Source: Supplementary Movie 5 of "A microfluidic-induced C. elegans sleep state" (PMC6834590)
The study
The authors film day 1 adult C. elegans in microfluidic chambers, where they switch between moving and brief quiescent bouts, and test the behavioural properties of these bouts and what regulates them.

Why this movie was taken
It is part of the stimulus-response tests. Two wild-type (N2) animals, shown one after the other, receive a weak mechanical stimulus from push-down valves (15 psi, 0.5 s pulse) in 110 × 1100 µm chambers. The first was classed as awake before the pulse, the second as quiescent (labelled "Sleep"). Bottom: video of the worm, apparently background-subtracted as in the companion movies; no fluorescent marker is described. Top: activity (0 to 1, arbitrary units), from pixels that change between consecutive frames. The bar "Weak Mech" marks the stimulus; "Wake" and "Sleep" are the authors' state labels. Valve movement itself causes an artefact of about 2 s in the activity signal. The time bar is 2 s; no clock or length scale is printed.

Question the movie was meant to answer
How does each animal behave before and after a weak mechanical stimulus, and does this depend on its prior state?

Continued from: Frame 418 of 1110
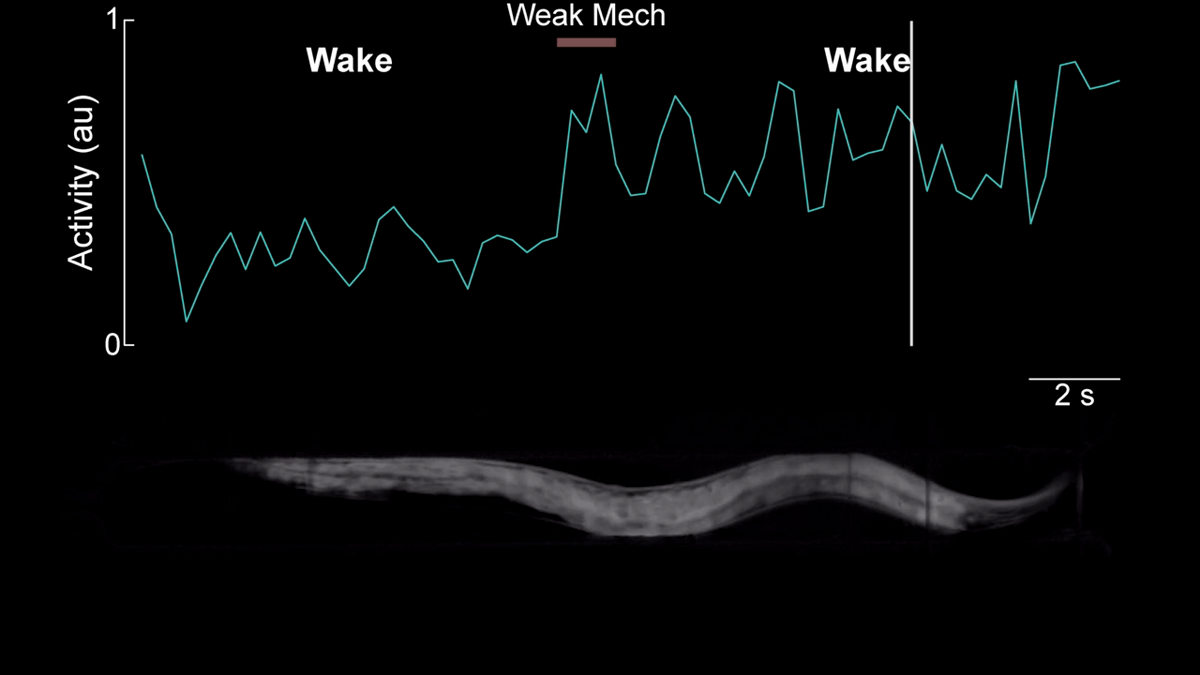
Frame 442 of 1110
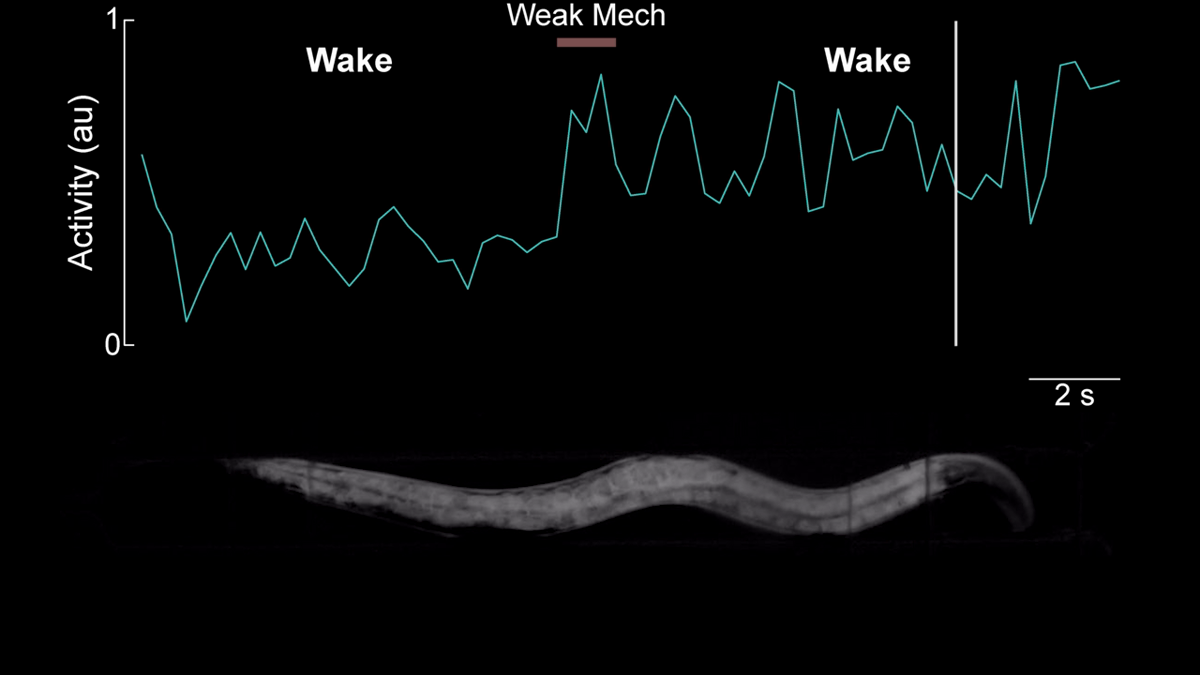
The awake worm keeps sending forward waves tailward almost 9 s after the pulse, but its head now bends away from the blocked end instead of pushing into it. Over about 1 s, the head first straightens obliquely until its tip reaches a side wall and then lies along that wall. It finally hooks steeply toward the opposite wall, with its tip clear of the end barrier. Head muscles on the two sides have probably exchanged contraction and relaxation, with a stronger bend than in ordinary crawling. This could begin a turn, but it could also be another deep head sweep.

Behind the head, the crest and troughs run far tailward and the previously straight rear body bends into the trough. The front gut and tail gain no net ground and slip slightly back, so thrust still fails while the wave direction remains forward.

Activity fluctuates between about 0.5 and 0.67, lowest as the head settles along the wall and about 0.6 as it hooks, and undulation continues without a quiescent pause.

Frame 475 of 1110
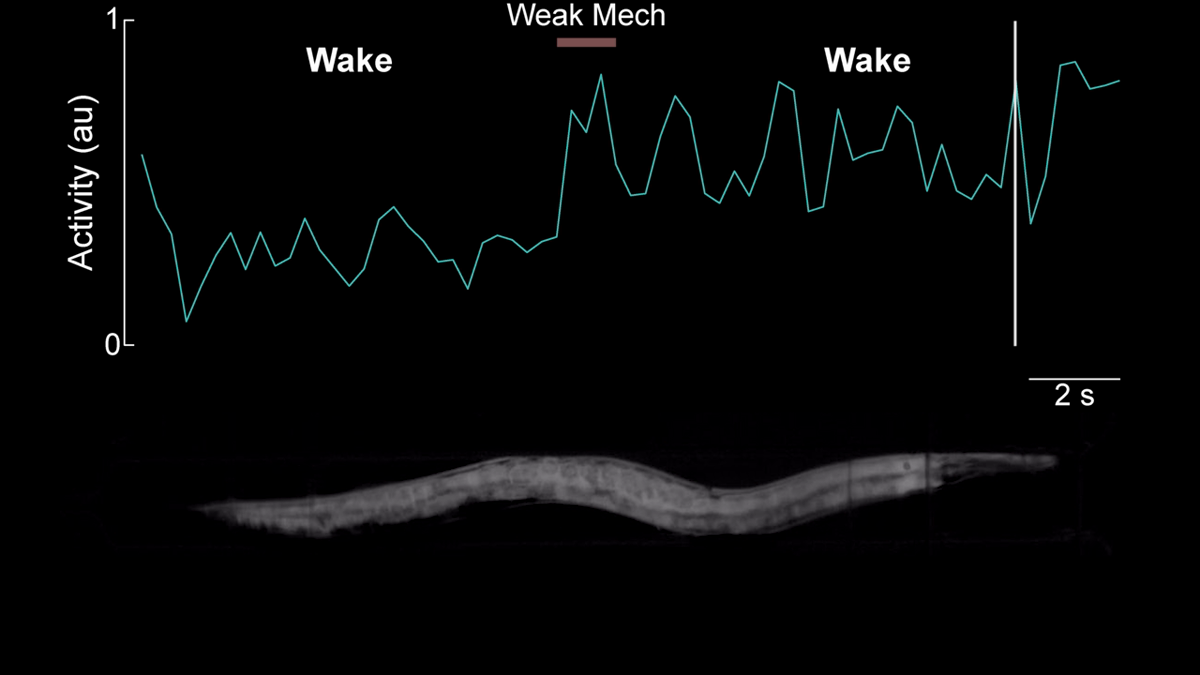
The awake worm opens its deep head hook without turning and keeps undulating forward, about 10 s after pulse onset. The earlier hint of a turn does not hold up, as the hook now looks like one exaggerated head sweep. The contracted side of the head probably relaxes first, letting the head swing out toward the blocked end. The tip then curls to the opposite side, and the whole head settles straight along one wall.

Behind it, the crest and trough run steadily tailward. The tail crosses quickly to the other wall, so its dorsal and ventral muscles have probably exchanged roles. The front gut gains slightly, then slips back, and the egg-like compartments and tail also end farther back. Because the bends travel much farther than the body slides, this is still forward drive with slip, not a clear reversal.

Activity stays near 0.45–0.5 throughout, the tail crossing included, so the worm is moving at a moderate pace that is still above most of its pre-pulse level. A lasting effect of the pulse cannot be separated from spontaneous wakefulness.

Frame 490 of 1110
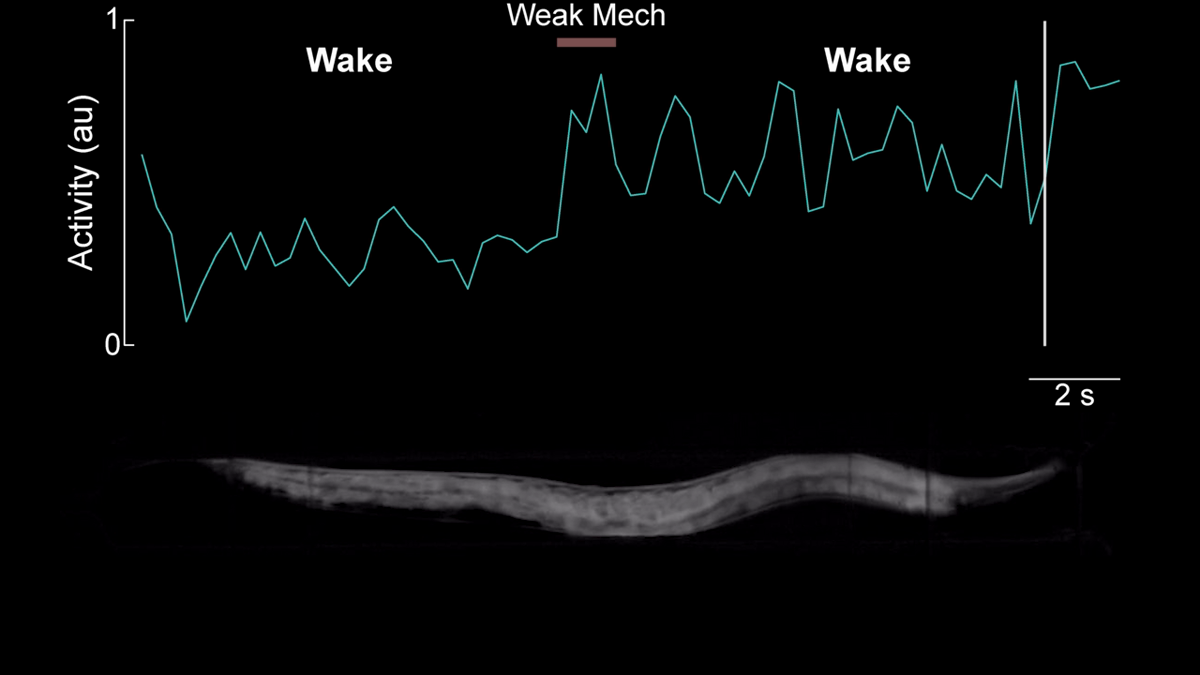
The awake worm keeps sending forward waves tailward almost 11 s after the pulse, starting another bend just behind its head. Over about 0.65 s, the pharyngeal region first drops away from the wall it had lain along while the tip turns back toward that wall near the blocked end. This tight curl then eases into a smooth arc. The neck muscles have probably contracted on the opposite side while the tip, held up by the barrier, bends the other way.

The fast phase comes first: the tail third crosses to the opposite wall and the old crest flattens into the rear body. After that, the trough and new crest slide tailward more slowly while the front gut gains a little ground. The tail tip barely advances, so thrust is still mostly lost to slip.

Activity is about 0.8 in the fast phase and about 0.4 in the slow one. Since the body changes posture clearly throughout, the lower value is not a quiescent pause.

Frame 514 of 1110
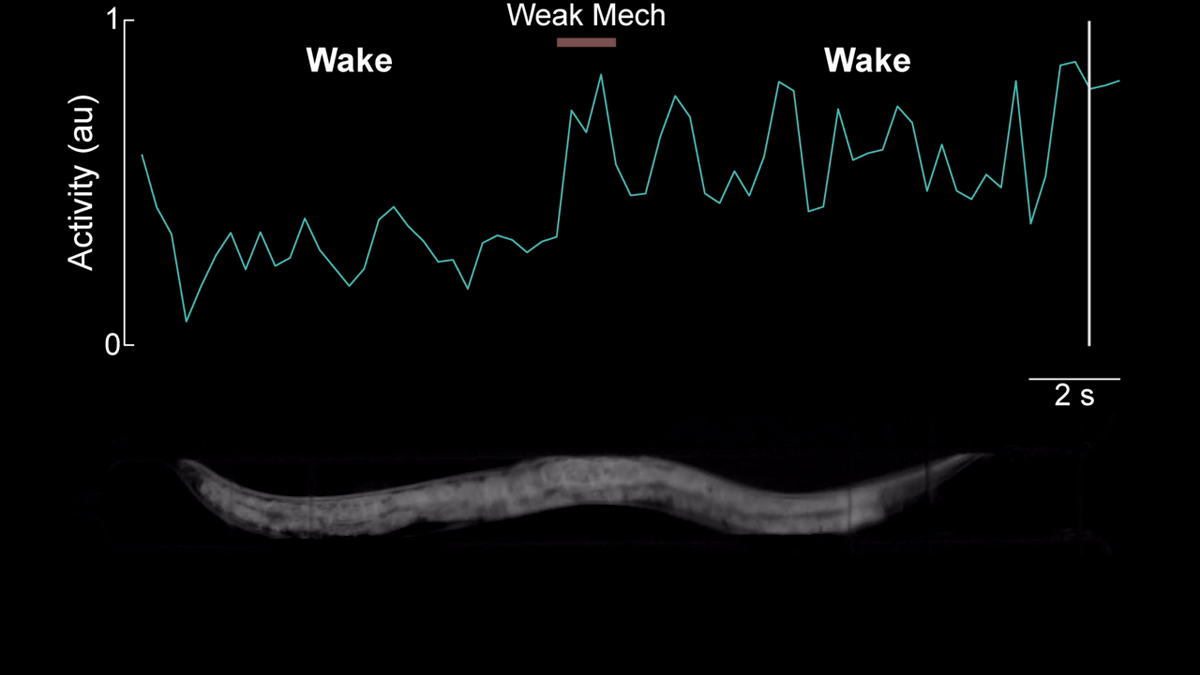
The awake worm now appears to make its first clear reversal, about 11–12 s after pulse onset and after many seconds of pushing against the chamber end. In the first third of a second it is still driving forward, with bends edging tailward while the head swings against the wall beside the barrier. The wave direction then flips: the tail whips between walls fast enough to blur, starting new bends at the rear, while the existing crest and trough run toward the head, roughly three times faster than the earlier bends ran tailward. The head curls across and is pulled off the barrier, and the front gut retreats with it by most of a body width as the tail moves toward its own end. Unlike the earlier slides, wave and body direction agree on backward drive, although images taken only three times a second leave some doubt about so fast a wave.

In other work, nose touch (ASH, FLP, OLQ) recruits AVA and A-type motor neurons for such reversals. Repeated contact here is a probable trigger, more so than the distant pulse, though a spontaneous reversal is possible. Activity rises from about 0.5 in the last forward step to about 0.85 in the reversal, reflecting fast, whole-body backward undulation.

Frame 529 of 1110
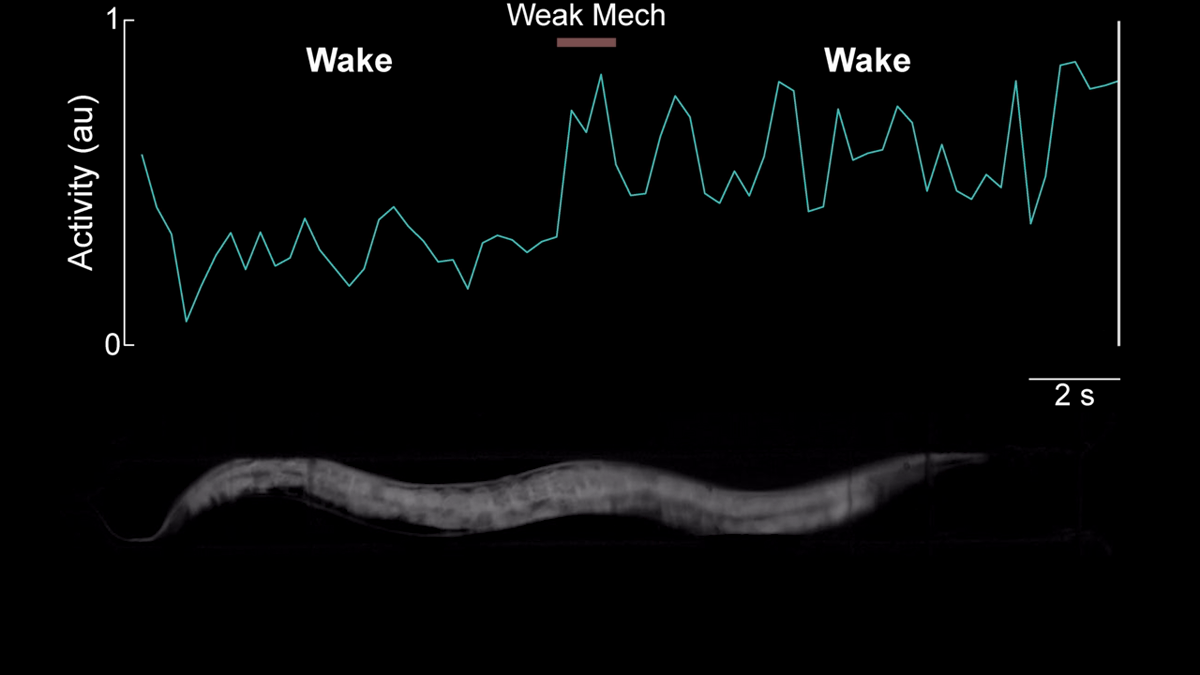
The awake worm continues its reversal, then perhaps begins to leave it, with strong activity up to the end of its record, about 12.5 s after pulse onset. In the first half of this 0.65 s, the bends still run toward the head: the mid-body crest moves forward along the body, the trough ahead of it reaches the head, and a new bend forms at the tail. This supports the earlier reversal call.

The head then swings back to the opposite wall and the front bends return almost to their starting positions, while the tail tip curls near its chamber end and the rear gains an extra bend. Front circuits may be restarting forward waves while the tail still carries backward ones, but the movement is too fast to settle direction. The front gut and egg-bearing region retreat only slightly, so slip persists.

Activity stays near 0.8, against mostly 0.2–0.4 before the pulse. This animal never becomes quiescent, though its late vigour probably also reflects barrier contact.

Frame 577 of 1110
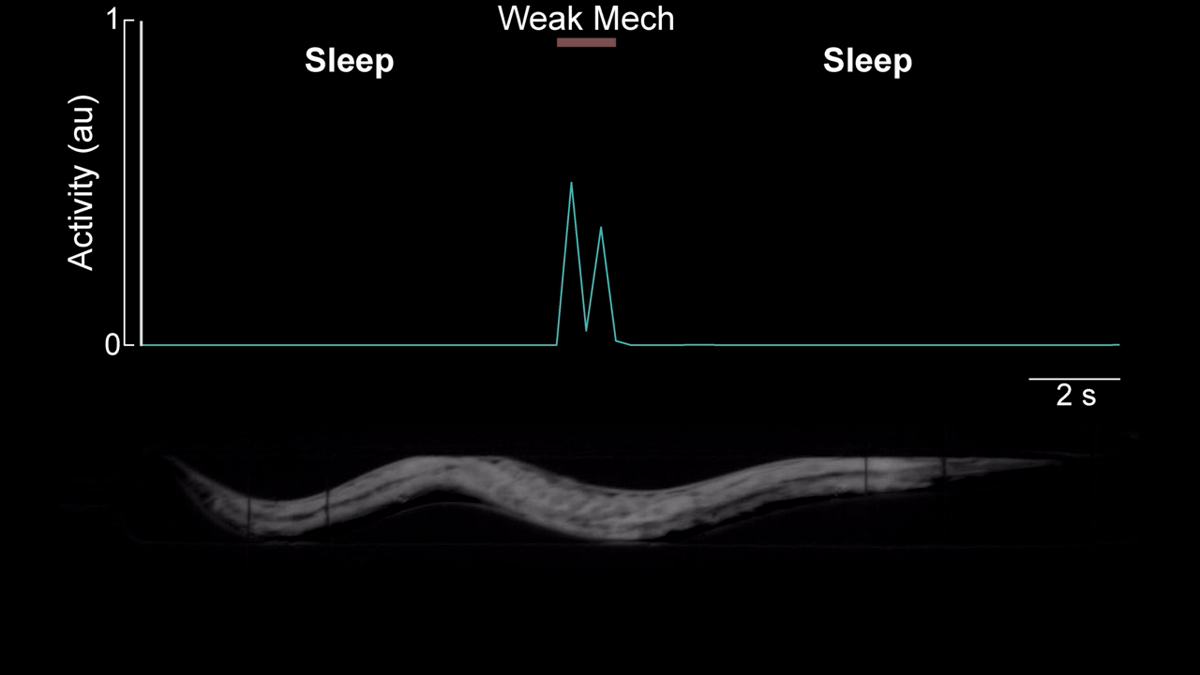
The system is now a second adult worm, one classed as quiescent, whose locomotor circuit appears to be silent before the pulse. Its body lies extended along the chamber with shallow alternating bends. A single still cannot show stillness, but the already drawn trace stays essentially at zero before the pulse, unlike the first worm's 0.2–0.4. The finely tapered end is probably the tail. The animal has not gone straight or limp, so it may simply have stopped mid-wave, with bends kept by residual muscle tone, body stiffness or wall contact.

The trace shows two short peaks, near 0.5 and 0.35, about 0.65 s apart and confined to the expected artefact window. They probably reflect the valve pressing and releasing, then activity returns to zero. If the video confirms this, the weak input fails to arouse the worm. In other work, RIS activity suppresses locomotion during sleep, but weaker sensory transmission and motor inhibition would look alike here.

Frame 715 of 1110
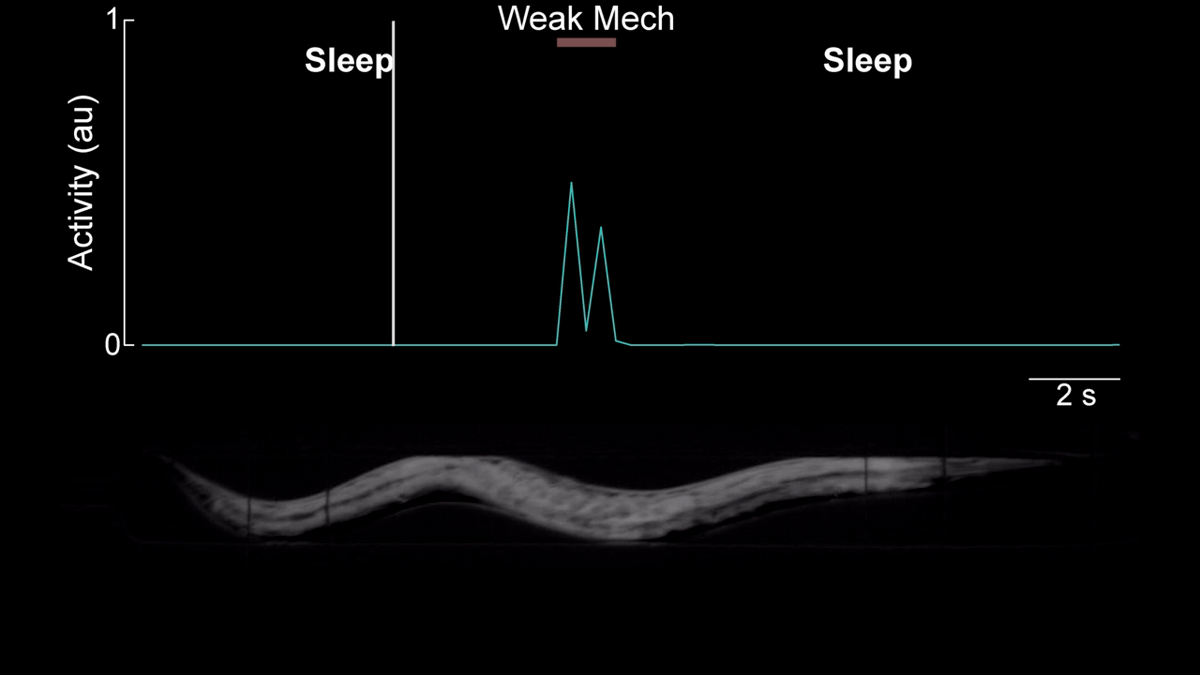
The second worm is truly immobile before the pulse: over about 5.5 s of trace time its bends, both body tips and internal tissues keep the same positions, and activity stays at zero. This confirms what the single still could not show, and contrasts with the first animal, which threaded slowly through its turn over a similar period. Even the small head swings of an awake worm are absent, so head and body muscles alike seem to receive no changing motor drive, as expected if quiescence silences the whole locomotor circuit rather than only forward crawling.

The bends neither deepen nor relax, so the posture is stably held, though whether by muscle tone, stiffness or wall contact remains open. Stillness alone does not prove sleep rather than a simple pause; that depends on reduced responsiveness, which the pulse, still about 3.6 s away, will test.

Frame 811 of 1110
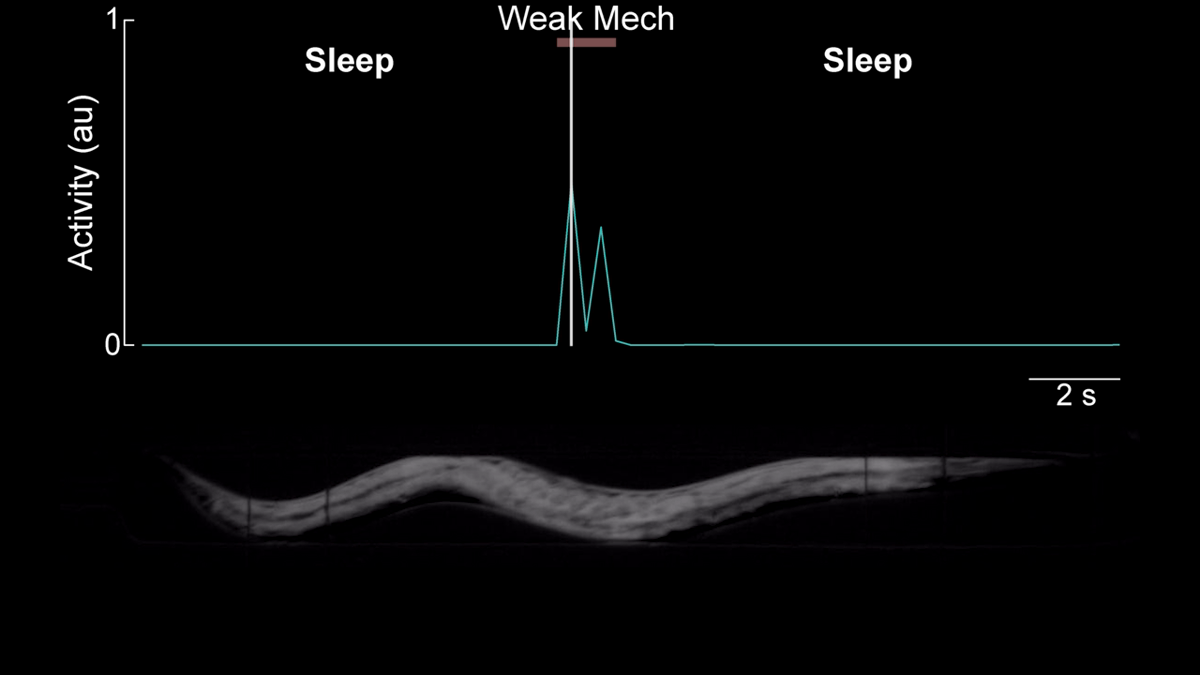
The second worm stays immobile through the remaining 3.6 s before the pulse, and its motor system is still silent as the stimulus begins. Its bends, both body tips and internal tissues hold the same positions, so no head swing or stirring of its own precedes the test, and the quiescent bout has now lasted more than 9 s unbroken.

The stimulus bar has begun, but the chamber edges that show the valve pressing are not yet visible around the worm. Activity nevertheless jumps from zero to about 0.5 at the cursor, because each plotted value compares the image shown with the one after it. The jump therefore says nothing about muscle contraction here: this posture is the resting baseline, not a response or a failure to respond.

Whether touch neurons detect the pulse, and whether any signal reaches the command interneurons, remains open. It is also too early to call this a failed response, because the first worm's change followed the visible pressing of its chamber, and arousal from quiescence may take longer.

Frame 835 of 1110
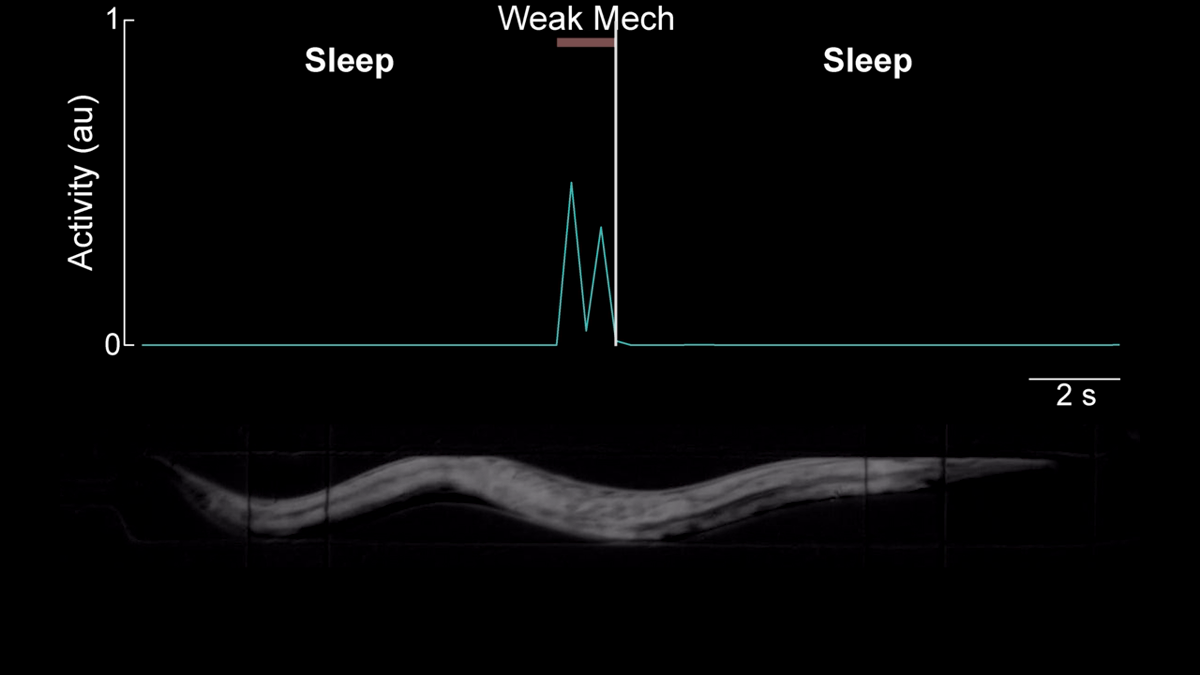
The second worm stays quiescent through the whole pulse, about 1.3 s after onset, by which time the awake animal had already completed a large change in posture. It makes no head swing and no new bend from either end, so the locomotor circuit still sends no visible changing drive to the muscles.

The pulse does reach the body mechanically. As chamber and valve edges become visible, the part of the body toward the tail that lies under a valve is pushed sideways by up to about a tenth of the chamber's width, the body then holds still in that position, and it springs back as the edges fade. Only a slight shift is left, clearest at the head, which has settled a little away from its wall. Displacement that follows pressing and release this exactly looks passive. It supports assigning both activity peaks, near 0.5 and 0.35, to the valve rather than to two twitches, and it is far smaller than the awake worm's change in posture, which passive pushing alone would therefore struggle to explain.

The weak stimulus has therefore failed to evoke the rapid response seen in wake. Quiescence may weaken touch signalling, its relay to command interneurons such as PVC and AVB, or motor output; behaviour cannot separate these. In other adult sleep, responses of the chemosensory neuron ASH were unchanged while those of the premotor interneuron AVA were weaker and later (PMC7939084), which makes a block at the relay plausible. A delayed awakening remains possible, though the trace ahead stays near zero.

